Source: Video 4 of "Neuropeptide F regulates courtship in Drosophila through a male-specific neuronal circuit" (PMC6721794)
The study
The authors ask how NPF, NPF-producing neurons and P1 neurons (a known courtship decision centre in the male brain) take part in male courtship, using mutants, neuron silencing and activation, anatomy and calcium imaging.

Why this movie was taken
It tests for a functional link between P1 neurons and a cluster of NPF neurons called NPFM. A dissected adult male brain (UAS-P2X2,LexAop-GCaMP3/+;R71G01-Gal4,npfLexA/+) sits in saline, anterior side up, under a confocal microscope. P2X2, an ATP-gated cation channel, is expressed in P1 neurons and a few others (R71G01-Gal4), so added ATP should excite them. GCaMP3, a calcium sensor that brightens as calcium rises, is in NPF neurons; NPFM neurons are imaged. The single panel is false-coloured on a dark blue background; no colour key is shown. The red label "ATP" marks ATP application (5 mM final, per the methods). Methods give about 10 sections, 1 µm apart, per cycle, with 2 s between cycles; no clock is printed. Scale bar 10 µm.

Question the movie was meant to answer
Does GCaMP3 fluorescence in NPFM neurons change after ATP is applied, and if so, in which cells, in what direction and for how long?

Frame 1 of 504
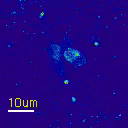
The NPFM neurons are at rest, before any ATP label has appeared, and their GCaMP3 gives only a weak signal. Two cell bodies stand out, each roughly 5-7 µm long, which is typical of fly central neurons. One is brighter, with a small hot spot, and its neighbour is dimmer. A fainter patch against the brighter cell's far side is probably a third soma, partly overlapping it in the imaged depth. The difference in baseline between cells could reflect resting calcium, but also sensor level or depth. The scattered bright specks around them are too small to be somata and can't be identified from this frame.

In males, P1 neurons integrate pheromonal and other sensory cues and promote courtship, while NPF neurons release a peptide that modulates motivated behaviours. Here ATP stands in for natural input: fly neurons normally have no P2X receptors, so ATP should open P2X2 only in the R71G01 neurons, letting in cations and depolarising them. If these excite NPFM cells, directly or through intermediates, voltage-gated channels there should admit calcium and GCaMP3 should brighten. Inhibition might lower the signal, though a dim baseline leaves little room to see a fall. Because R71G01 labels more than P1, a response would not by itself prove a P1 origin.

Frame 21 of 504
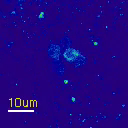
The NPFM neurons stay at rest: no ATP label has appeared, and no cell body shows a calcium rise. GCaMP3 keeps the same ranking throughout, with one brighter soma, a dimmer neighbour and the faint patch on the brighter cell's far side, so these cells show no obvious spontaneous calcium transients in this stretch. That gives a fairly steady baseline for judging an ATP response.

The hot spot in the brighter soma looks weaker by the end, but the bright specks outside the cells also change shape and intensity slightly, so a small shift in the imaged depth explains this better than a local calcium fall.

The brighter soma's signal is stronger around its rim than in its middle. GCaMP3 is known to be largely kept out of the nucleus, so the sensor is probably filling a thin shell of cytoplasm around a large nucleus. Very faint patches above and below the pair may be further NPF somata or out-of-focus parts of these cells.

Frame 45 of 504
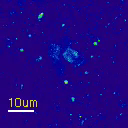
The NPFM neurons remain at rest, with no ATP label and no calcium rise in any soma. The brighter soma holds its GCaMP3 level through most of the interval, but its hot spot flickers below the peak it had in the first scans, so that weakening lasts. The dimmer neighbour and the third cell fade slightly, a little at each scan. Such a gradual fade without any transient suggests mild bleaching or slow settling rather than inhibition, and it strengthens the case that these neurons are quiet without P2X2 stimulation.

Only in the last step, between frames 41 and 45, does the picture change abruptly. The brighter soma becomes clearly dimmer and more ring-like and its hot spot weakens, while the third cell and the patch above dim a little; the neighbour and the patch below hardly change. New specks appear outside the cells at the same moment, while several older ones stay put. Neuronal inhibition would not create specks outside the somata, so the tissue has probably shifted slightly in depth, bringing different cytoplasm and nucleus into view. A disturbance of the saline could do this, but its cause isn't visible. This dimming should not be read as a calcium fall.

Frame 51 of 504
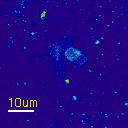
The NPFM neurons are still at rest, with no ATP label and no convincing calcium rise. In a single step between frames 46 and 50, all the somata move together by about 0.5 µm. The bright specks move the same way, several of them two or three times as far, and some brighten, change shape, vanish or appear. The tissue has therefore probably moved sideways and in depth again, and not as one rigid block. The brighter soma returns to about the level it had before the dimming at frame 45, with its signal concentrated beside the third cell. A new view through its cytoplasm explains this better than a calcium rise confined to that cell.

This view also shows the third cell as a dim ring of its own, which strengthens the earlier guess that it is a separate soma with a dark nucleus. The quick recovery of the brighter soma and the third cell confirms that their dimming was not a lasting loss of calcium.

Because the resting level shifts with the tissue, an ATP response should be judged against the range of these baselines, not only the level at frame 45.

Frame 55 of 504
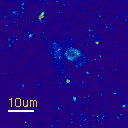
The NPFM neurons remain at rest: no ATP label has appeared and GCaMP3 shows no calcium rise in any soma. The brighter soma is slightly dimmer, losing some of the strong signal beside the third cell, while its dimmer neighbour keeps a similar overall level with only a few brighter grains. These changes are small and fall within the baseline range already seen, so they say little about firing.

The tissue is still settling, but not as one rigid block. Many specks shift together by about 1 µm, while the somata and a few other specks hardly move. The shifting specks therefore probably lie in a different layer, perhaps nearer the brain's surface, sliding or deforming relative to the cell bodies. They are poor reference points for correcting the somata's position.

The third cell now looks more evenly filled, so its ring shape depends on the slice and is weaker evidence for a separate soma than I suggested.

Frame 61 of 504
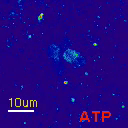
ATP has now been applied, with the label appearing between frames 56 and 60, but the NPFM neurons show no clear calcium rise yet. The brighter soma looks more evenly filled and keeps one hot spot next to the third cell, while its dimmer neighbour and the third cell are no brighter, perhaps slightly dimmer. These differences lie within the baseline range.

They also come with another movement: the somata shift together by about 0.9 µm, and the specks move the same way by roughly 0.5 to 1.4 µm, some of them changing shape. Adding ATP solution may have nudged the brain, although similar shifts came before the label. Everything now moves in one direction but by unequal amounts, so uneven tissue deformation fits better than the sliding separate layer I suggested.

This is essentially the first view after ATP, so a lack of response says little. ATP must still diffuse into the tissue and open P2X2, and the excited R71G01 neurons must then pass on their activity, possibly through intermediates.

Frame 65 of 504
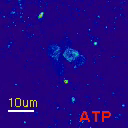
The NPFM neurons still show no clear calcium rise, and this is only about the second distinct view since the ATP label appeared. The brighter soma returns to a ring with a darker centre, and its hot spot loses its sharp peak and spreads along the rim. The third cell shows a slightly clearer rim, and the dimmer neighbour gains a few brighter grains. These differences fall within the resting range. Nearby specks dim, vanish or appear in the same step, so a new view through cytoplasm and nucleus explains them better than P2X2-driven excitation or inhibition. If ATP has reached the R71G01 neurons, any effect on NPFM calcium is not yet detectable.

The somata have now returned to within about 0.2 µm of where they lay before the disturbance at frame 45. The jolts therefore look like one temporary displacement around the time of the label, perhaps from the handling needed to add ATP.

The image is unchanged until frame 65, specks and grain included, so each scan is held for about five frames. The quiet baseline thus rests on only about a dozen independent views, and brief transients between scans could be missed.

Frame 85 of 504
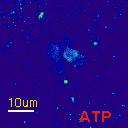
The NPFM neurons still show no calcium response, now about six independent views after the ATP label appeared. The brighter soma alternates between a ring and a more evenly filled profile, its hot spot beside the third cell fluctuating. The dimmer neighbour and the third cell vary only in their grain, and no soma brightens or dims progressively. The somata and main specks now largely hold their positions, so this stretch is a better test than the earlier ones, and it argues against a large, immediate rise in these cell bodies.

If the 2 s interval in the methods applies, at least about 10 s have passed. P2X2 channels open within milliseconds of binding ATP, so gating itself would not cause such a delay. More likely, ATP is still mixing and penetrating the brain, or the route to NPFM neurons is slow or indirect. Weak excitation below GCaMP3's detection, or no effective link, also remains possible. With this dim baseline, mild inhibition could be missed.

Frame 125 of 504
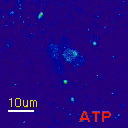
The NPFM neurons still show no calcium rise, now about 14 scans, or at least 25 s, after the ATP label appeared. The brighter soma keeps its ring and the hot spot next to the third cell, while its neighbour and the third cell stay dim. No cell brightens step by step, so a strong, fast excitation by R71G01 neurons looks less likely, unless ATP is still reaching them slowly through the tissue.

By the end, the brighter soma and its dimmer neighbour look slightly weaker. Mild inhibition would do this, but some specks outside the cells fade too, and the somata have drifted by a fraction of a micrometre. The faint patch below the dimmer neighbour also becomes a more continuous oval, so a small change in depth, perhaps with bleaching, explains the dimming at least as well. That oval shape modestly supports the earlier guess that the patch is another, out-of-focus NPF soma.

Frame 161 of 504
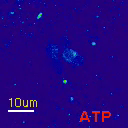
The NPFM neurons still show no calcium rise about 21 scans, or at least 40 s, after the ATP label appeared. Instead, the brighter soma dims over many scans, its rim and the hot spot next to the third cell both weakening, until its GCaMP3 sits well below its resting range and about a third lower on the false-colour scale. This is a real trend, far larger than the flicker between scans.

The dimming is shared: the neighbour, the third cell and the faint patches all end fainter, and several specks outside the cells weaken too, although the largest speck below the somata fades only slightly. The somata also drift sideways by about 0.5 µm. A common cause, such as a slow change in depth or bleaching of GCaMP3, therefore fits better than synaptic inhibition of particular NPFM cells. The brighter soma falls furthest, so some inhibition, direct or through intermediates, could be added there. Without a brain lacking P2X2 for comparison, these can't be separated here.

Delayed excitation remains possible, but nothing yet shows R71G01 neurons driving these cell bodies. Any later rise will have to be judged against both this lowered level and the level before ATP.

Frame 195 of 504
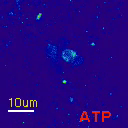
The brighter NPFM soma begins a calcium rise, probably its first response, at least about 45 to 50 s after the ATP label appeared. Its GCaMP3 steps up at about frame 175, most strongly at the hot spot beside the third cell, then around much of the rim, and it stays raised. By frame 195 it is still just under its level before ATP, so the rise is clear only against the dimmed level that came before it. The dimmer neighbour, the third cell and the faint patches stay at their lowered levels, so any response is confined to one cell so far.

The main specks do not brighten with it, which argues against a general gain in signal. However, the somata drift by a fraction of a micrometre, and a fuller view of cytoplasm gave similar rims before ATP, so this is not yet proof of a response.

If real, the delay could reflect slow ATP penetration. But rat P2X2 expressed in fly taste neurons is half-activated by about 9 µM ATP (PMC7237442), far below the 5 mM used here, so only a small fraction needs to arrive. Slow or indirect excitation from R71G01 neurons is therefore at least as likely.

Only this cell has recovered from the dimming, and not fully, so bleaching or a lasting change in depth may still lower the others.

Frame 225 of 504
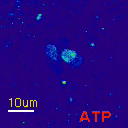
The NPFM neurons now gain calcium, about 33 scans, or at least a minute, after the ATP label. In the brighter soma, GCaMP3 dips slightly at frame 200, then climbs at nearly every scan and passes its whole pre-ATP range at about frame 215. The rise strengthens the hot spot beside the third cell and the opposite rim, then fills much of the darker centre by frame 225. The dimmer neighbour starts climbing in the same stretch, from about frame 205, but from a lower level, so it only passes its own resting range at frame 225. The third cell shows no convincing change.

The somata hardly move, and the elongated speck above them dims as they brighten, so a general gain in signal is unlikely and a depth shift less likely than before. This strengthens the tentative rise at frame 195, which is no longer confined to one cell.

The nearly simultaneous climb in two cells points to a shared drive that builds up slowly. ATP slowly recruiting R71G01 neurons would fit, perhaps with intermediates or slow transmitters. Different input strength or sensor level could explain why one cell shows it more strongly. A direct ATP effect can't be excluded without a P2X2-free control.

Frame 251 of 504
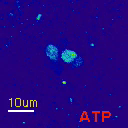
The calcium rise in the NPFM neurons is now clear in two cells and probably touches a third, about 38 scans, or at least 75 s, after the ATP label. The brighter soma keeps climbing until GCaMP3 fills nearly its whole profile and its hot spot broadens, levelling off from about frame 245. The dimmer neighbour, about three scans behind, brightens evenly and is still climbing at frame 251. The third cell also gains signal over several successive scans, ending at or slightly above its brightest resting level. The tissue just beyond it stays dark, so simple spread of light from the brighter soma is not an obvious cause, but the rise is small and its response is only probable.

The somata stay in place and the largest speck is steady, so drift or gain is now a poor explanation. The filled centres probably mean that brighter cytoplasm above and below the nucleus contributes, or that some sensor sits in the nucleus.

The slow climb without visible spikes suggests sustained depolarisation or many unresolved calcium transients, as prolonged R71G01 excitation could produce. The stagger of several seconds may reflect unequal input or sensor level, and doesn't show that one NPFM cell drives the other.

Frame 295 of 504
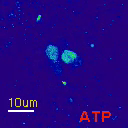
The two main NPFM responders now hold their calcium raised, about 47 scans, or at least 90 s, after the ATP label. In the brighter soma, GCaMP3 stays high almost throughout the profile and peaks slightly at about frame 280, with only scan-to-scan fluctuations along the rim. Its hot spot beside the third cell broadens. The dimmer neighbour reaches its own plateau by about frame 260, with little further gain.

Such a plateau suggests that calcium entry is roughly balanced by pumping and buffering while excitation continues. P2X2 desensitises only slowly in whole-cell recordings (PMC5979340), so bath ATP could keep R71G01 neurons active; partial GCaMP3 saturation might also flatten the curve.

The other cells behave differently. The third cell falls back at about frame 255 into its resting range, so if it responded, it did so briefly. The faint patch below the dimmer neighbour gains signal scan by scan from about frame 255 and passes its resting level. It may be another NPF soma responding late and weakly. The patch above the brighter soma does not brighten with it, and if anything is fainter than at rest, so a general brightening of the field doesn't explain the rise. Slow drift in depth could still contribute.

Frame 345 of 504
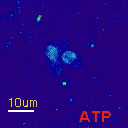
The brighter NPFM soma now recovers while its neighbour stays active, about 57 scans, or at least 110 s, after the ATP label. In the brighter cell, GCaMP3 holds until about frame 310, then falls over several scans until a ring with a darker centre returns. By frame 345 it is back at about its pre-ATP level, though still above the dimmed level from which its rise began. The dimmer neighbour keeps nearly all its raised signal, so the two cells end at equal brightness.

A fall in one cell argues against general bleaching or a loss of gain. Calcium removal there now probably exceeds entry, because its input has weakened, its calcium channels have inactivated or it receives inhibition. Fading ATP or P2X2 desensitisation could contribute if the neighbour, which rose slightly later, also falls later. A slight depth shift may exaggerate the ring.

The patch below the neighbour keeps gaining signal and is now about half as bright again as at rest on the false-colour scale, most clearly at the end farther from the neighbour. That makes spread of light from the neighbour unlikely and a weak, late response of another NPF soma more likely, although its boundary is too faint to be sure. The third cell continues to fade.

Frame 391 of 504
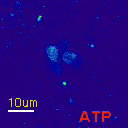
The first NPFM soma to respond keeps dimming, now below its resting level, while its neighbour stays raised, about 66 scans, or at least 130 s, after the ATP label. In the first cell, GCaMP3 weakens unevenly, with a short pause at about frames 370-384, to a thin, grainy ring. It leaves its pre-ATP range at about frame 365 and ends below even its dimmest level before the rise. The neighbour becomes the brighter of the two from about frame 350, reversing their resting order, then steps down at about frame 365 and settles at a level still well above rest.

Simple clearance of the evoked calcium should stop near baseline, so something else probably adds to the later part of the fall: bleaching, a change in depth, inhibition or an after-hyperpolarisation. The largest speck is steady and the somata barely move sideways, but the third cell is fading too, which favours a shared loss of signal on top of recovery.

The neighbour's step down lasts for several scans, so it is more than flicker, and could be a later, partial decline as the shared drive wanes. With ATP presumably still in the bath, the unequal decay suggests the cells differ in input, inhibition or calcium handling.

The patch below the neighbour peaks by about frame 350 and then fades to slightly above its resting level, as a transient late response would.

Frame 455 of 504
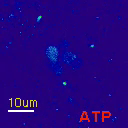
The first NPFM soma to respond keeps losing signal, and its neighbour declines too, though much more slowly, about 79 scans, or at least 155 s, after the ATP label. In the first cell, GCaMP3 holds its grainy ring through about frame 402, then fades stepwise to a faint profile with only a small patch left beside the third cell. The neighbour flickers and ends slightly dimmer, but remains clearly filled and above its resting level.

The neighbour rose later and is falling later, which modestly supports a waning shared drive, such as P2X2 desensitisation or tiring synapses, with each cell clearing calcium at its own pace.

The first cell is now far dimmer than it was before ATP, so recovery of its calcium cannot be the whole story. In the companion recording with the drivers swapped (Video 3), two NPFM cells also fade slightly before ATP, respond, and then sink well below rest. This recurrence makes cumulative bleaching or a slow change in depth more likely, though inhibition or an after-hyperpolarisation is not excluded. The neighbour's persistence means bleaching alone cannot set both cells' levels.

The third cell is also below its resting level. The patch below the neighbour stays close to, or slightly above, its own.

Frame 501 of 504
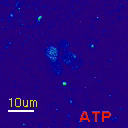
The NPFM neurons end in an unequal late state about 88 scans, or at least 175 s, after the ATP label. The first cell to respond has nearly stopped falling: its GCaMP3 creeps down at well under half its earlier rate, leaving a faint, grainy profile with a flickering patch beside the third cell. Recovery of its evoked calcium was complete long before, so this tail more probably reflects bleaching, depth or a lowered resting level, and the signal is close to the display's floor.

The neighbour remains filled and the brighter of the two. Under its scan-to-scan flicker it still drifts slowly down, at about the same pace as before, yet it stays above its pre-ATP level, so its response outlasts the recording. A slowly waning shared drive remains possible, but it cannot alone explain why one cell is spent while the other is still raised. Cell-specific input, inhibition or calcium handling probably adds to it.

Overall, two cells show a delayed rise, one transient and one prolonged, and two fainter profiles may have responded weakly. This is consistent with excitation by R71G01 neurons. Without a P2X2-free control, neither a P1 origin nor dependence on P2X2 is proven by this movie.

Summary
P1 neurons promote male courtship, and NPF neurons release a modulatory peptide. Here ATP should open P2X2 in R71G01 neurons, and any excitation passed to NPFM neurons should raise their calcium and brighten GCaMP3. Before the ATP label (frames 56-60), the NPFM somata were quiet, apart from slight fading and changes caused by tissue shifts. For about 45 s afterwards none brightened; from about frame 110 to 165 all dimmed, the brightest most. That soma then stepped up at about frame 175 and passed its pre-ATP range by frame 215 (over 1 min). Its neighbour climbed from about frame 205 and was half risen three scans after the first. Both held raised calcium at frame 295. The first cell fell from about frame 310, was back at its pre-ATP level by 345 and sank far below it by 455. Its neighbour declined slowly from about 365 but stayed raised to the end (about 175 s). Indirect transmission, slow transmitters or slow ATP penetration could explain the delay. Unequal input, inhibition or calcium handling probably explains the different decays. Times are minimum estimates, assuming each scan fills five frames and the 2 s interval applies.

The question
Yes: GCaMP3 rises after ATP in two NPFM somata. The brighter resting cell rises first and stays above its resting range for about 50 s or more (frames 215-345). Its neighbour rises slightly later and remains modestly above rest at frame 501. The third cell may respond weakly and briefly around frame 250, and the patch below the neighbour weakly and late (about 255-390); the patch above does not brighten. Frames 1, 55 and 161 show the baseline, delay and dimming; 225-295 the rise and plateau; 345-501 the unequal decay. The movie clearly shows the direction and the main responders, but duration only partly, because one response outlasts it. It answers the functional-link question only partly: there is no P2X2-free control, R71G01 includes more than P1, and this is one brain. The swapped-driver recording (Video 3) supports the link, since two NPFM cells there also rise after a delay of tens of seconds. For another target of these neurons, ATP gave a marked rise compared with controls without P2X2 (PMC7609064).

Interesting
1. The two responders recover differently, reversing their resting order from about frame 350. NPFM cells may differ in input, inhibition or calcium clearance. I am fairly sure of the difference, but unsure of its cause; in Video 3 two cells rise and fall nearly together. Repeating this in many brains with identified cells, then directly depolarising them with synaptic transmission blocked, would separate input from intrinsic handling.

2. The first responder ends far dimmer than at rest (frame 501 versus 1 and 55), and both cells in Video 3 do the same. Bleaching or a slow depth change is the more likely cause, with inhibition or an after-hyperpolarisation possible; confidence is moderate. Electrical recording, or imaging with a calcium-insensitive reference fluorophore and a no-ATP control, would test it.

3. A hot spot in the first responder, beside the third cell, persists through rest, rise and decline. It could be thicker cytoplasm, the neurite's origin or accumulated sensor. Its persistence is fairly certain, its identity unknown. Higher-resolution stacks with membrane and organelle markers would identify it.

